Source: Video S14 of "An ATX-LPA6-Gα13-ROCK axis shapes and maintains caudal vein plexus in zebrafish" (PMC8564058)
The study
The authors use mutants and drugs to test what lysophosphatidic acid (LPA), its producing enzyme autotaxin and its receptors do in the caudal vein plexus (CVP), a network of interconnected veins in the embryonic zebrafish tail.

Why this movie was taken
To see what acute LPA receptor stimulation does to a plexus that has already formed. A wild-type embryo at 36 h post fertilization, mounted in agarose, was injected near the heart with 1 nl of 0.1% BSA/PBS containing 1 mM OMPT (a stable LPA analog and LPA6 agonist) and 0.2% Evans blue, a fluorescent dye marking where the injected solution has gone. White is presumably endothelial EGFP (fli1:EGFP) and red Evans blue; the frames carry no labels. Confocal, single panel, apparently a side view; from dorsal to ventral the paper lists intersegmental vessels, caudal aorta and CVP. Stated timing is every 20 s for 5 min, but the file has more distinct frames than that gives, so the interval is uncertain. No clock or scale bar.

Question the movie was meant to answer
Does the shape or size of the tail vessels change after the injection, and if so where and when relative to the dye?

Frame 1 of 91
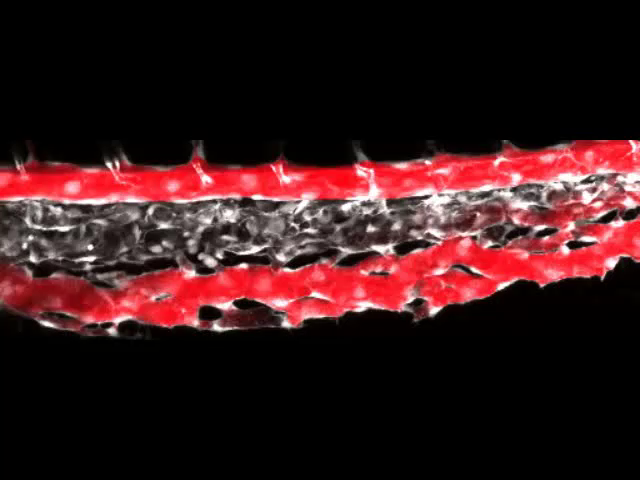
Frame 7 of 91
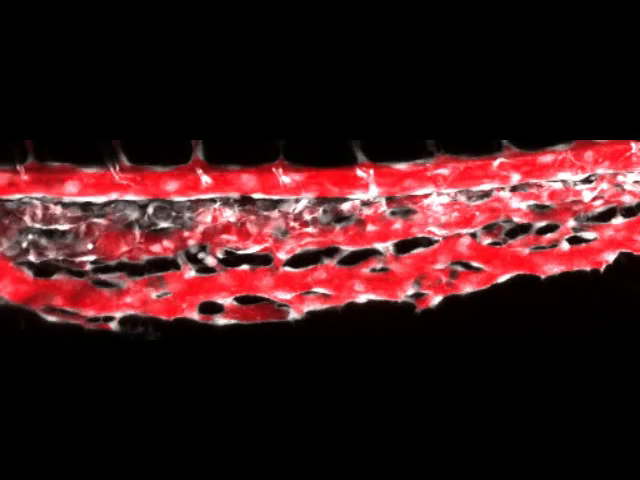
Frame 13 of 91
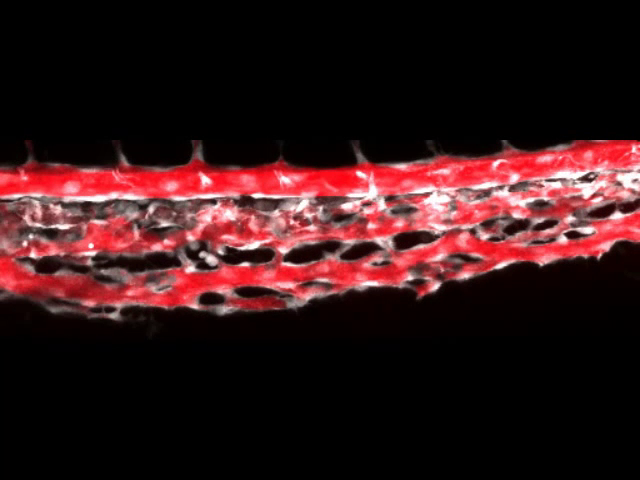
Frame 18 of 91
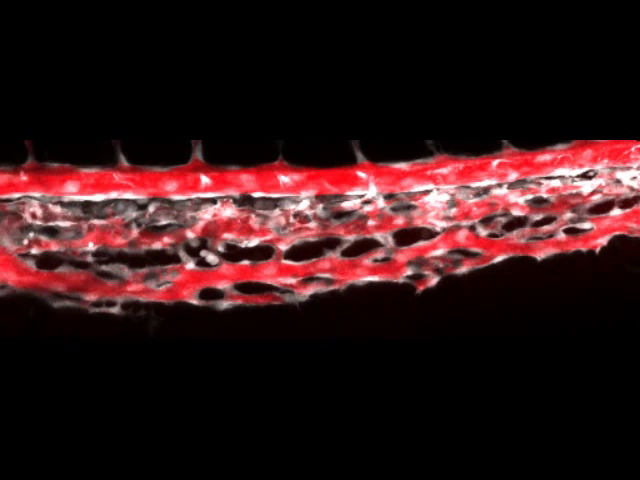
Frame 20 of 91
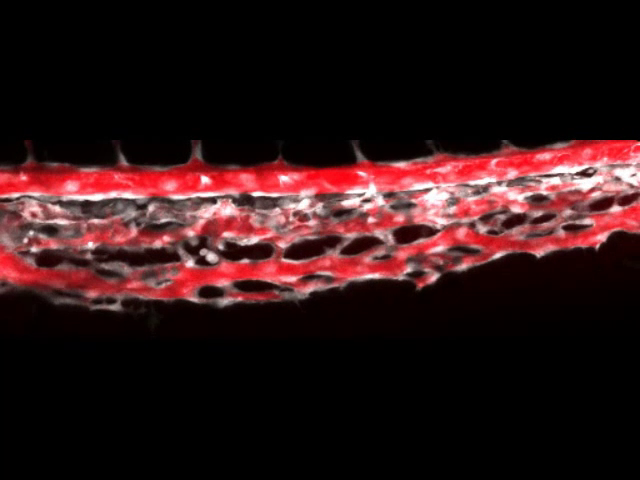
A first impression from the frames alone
Ventral wall becomes smoother and straighter as the vein loses depth. Seen: the wall is bumpy in close-ups of frames 1 to 20, then becomes a smooth, bright, nearly straight line by about frames 44 to 73. Toward the tapering end, concave stretches hang between pointed EGFP-positive tips. Inference: a wall that only deflated might keep its length and look slack or wrinkled, so smoothing with narrowing suggests that the endothelium shortens actively between anchor points. Elastic recoil of a stretched wall could also smooth it, and the early dye glare may exaggerate the bumps. This may help separate contraction from deflation, which the notes left open.

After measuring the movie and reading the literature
Shrinking tail vein's lower wall flattens only slightly
In the two filmed zebrafish embryos examined whose tail veins shrank strongly after an LPA-like drug, the lower edge of the vessels also became a little less wavy, but this does not tell whether the wall is contracting or only deflating.

The decisive test is missing: no opened movie shows a stopped heart without agonist, and none gives 3D wall length. Whether the smoothing reflects active shortening is therefore untested, and the indirect evidence goes against the mechanism proposed.

This movie holds 16 real images, consistent with one every 20 s. After the LPA analog the ventral wall rises about 35 px, nine-tenths of it by frame 37, while three of three intersegmental vessels stay within 2 px. The wall also loses some waviness: length over span falls from 1.107 to 1.063, and a second trace falls at five of five thresholds. Most of this comes from one of four stretches, around a hanging cell. Blur does not persist, but artificial blur could give a fall of similar size.

Comparison movies give limited support. The other strongly responding OMPT embryo, pre-treated with ATX inhibitor, also smooths at five of five thresholds, making two of two. The single traceable vehicle embryo has no consistent trend, although one threshold and one sub-window show falls as large. The ROCK-inhibited embryo falls slightly and the lpar6 mutant is mixed.

The description of the wall is partly wrong. Concave arcs between pointed tips are there from frame 1 and become shallower in three of three cases. The tips are not anchors: three of three rise 28-34 px with the wall. Length between landmarks drops about 5% and partly recovers. In the second OMPT embryo the main vein wall is smooth while still distended. Elastic recoil would smooth a wall equally well.

The same embryo shows an ordered retreat: in nine of nine bins the wall half-retreats 9-42 s after dye half-rises, posterior first. This suggests a local response, but venous flow runs the same way, so lost inflow could empty the vein in that order. The present movie shows no such wave; eight of eight bins retreat at 34-43 s. The better case for active constriction is the paper's own, from receptor mutants and a ROCK inhibitor, with three or four embryos per group.

The paper reports the constriction and infers endothelial contractile force; Fig 6, Fig S11 and the passages read do not mention wall outline. Later work ties circumferential actomyosin to zebrafish vessel constriction. What remains new is a small flattening of the wall, best taken as a by-product of a known response.

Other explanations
1. Active shortening between anchor points (the finding), about 7%. For: landmark length about 4-5% shorter at f49-73. Against: tips not fixed (3 of 3), arcs flatten (3 of 3), length partly recovers, most retraction precedes most post-f7 flattening.
2. Passive recoil on deflation or lost inflow as main cause of narrowing, about 25%. For: vein red falls 240 -> 85 in S14 (also expected from dilution); smoothing fits recoil equally; upstream-first order in S16 fits draining; the paper says the aorta constricts too. Against: receptor and ROCK dependence.
3. Imaging artefact, about 15% for post-f7 smoothing and likely for part of f1-f7. For: artificial blur gives a similar fall; vehicle S13 shows falls of similar size at one threshold. Against: edge width at f73-91 equals f1; 5 of 5 thresholds agree in S14.
4. Out-of-plane rearrangement in a projection: cannot be excluded.
5. Mounting drift: excluded by 3 of 3 static intersegmental vessels.

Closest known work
Nearest: PMC8564058 (opened; the source): same movie, same constriction, same active-contraction conclusion; left as new is only the measured small flattening of the ventral edge and its delay behind retraction. PMC12848307 (opened, passages): circumferential actomyosin bundles drive zebrafish vessel constriction, shown with laser-cut recoil, bundles also seen in the caudal vein plexus; developmental rather than acute agonist, diameter rather than wall outline. PMC12176649 (opened, passages): engineered endothelial tube, circumferential tension rises with pressure; no LPA. PMC10706262 (opened, passages): plexus lumens shrink and collapse as flow falls over days, and the venous part is inflated in silent-heart embryos at 48 hpf; slower, no agonist. Seven searches returned no paper on wall smoothing in acute plexus constriction.

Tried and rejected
Ridge path for S16 wall length jumped to the aorta from f55 and is discarded. Contours at thresholds 40 and 60 discarded. 2D contours of S13, S15, S18 and S20 run round loose cells (S13 ranged 1.126-1.537), so the column trace was used instead. S16 anterior values in a check were clipped at y 366; checks replace them. An earlier draft said the S16 order rules against pressure loss; flow direction weakens that, so I narrowed it.

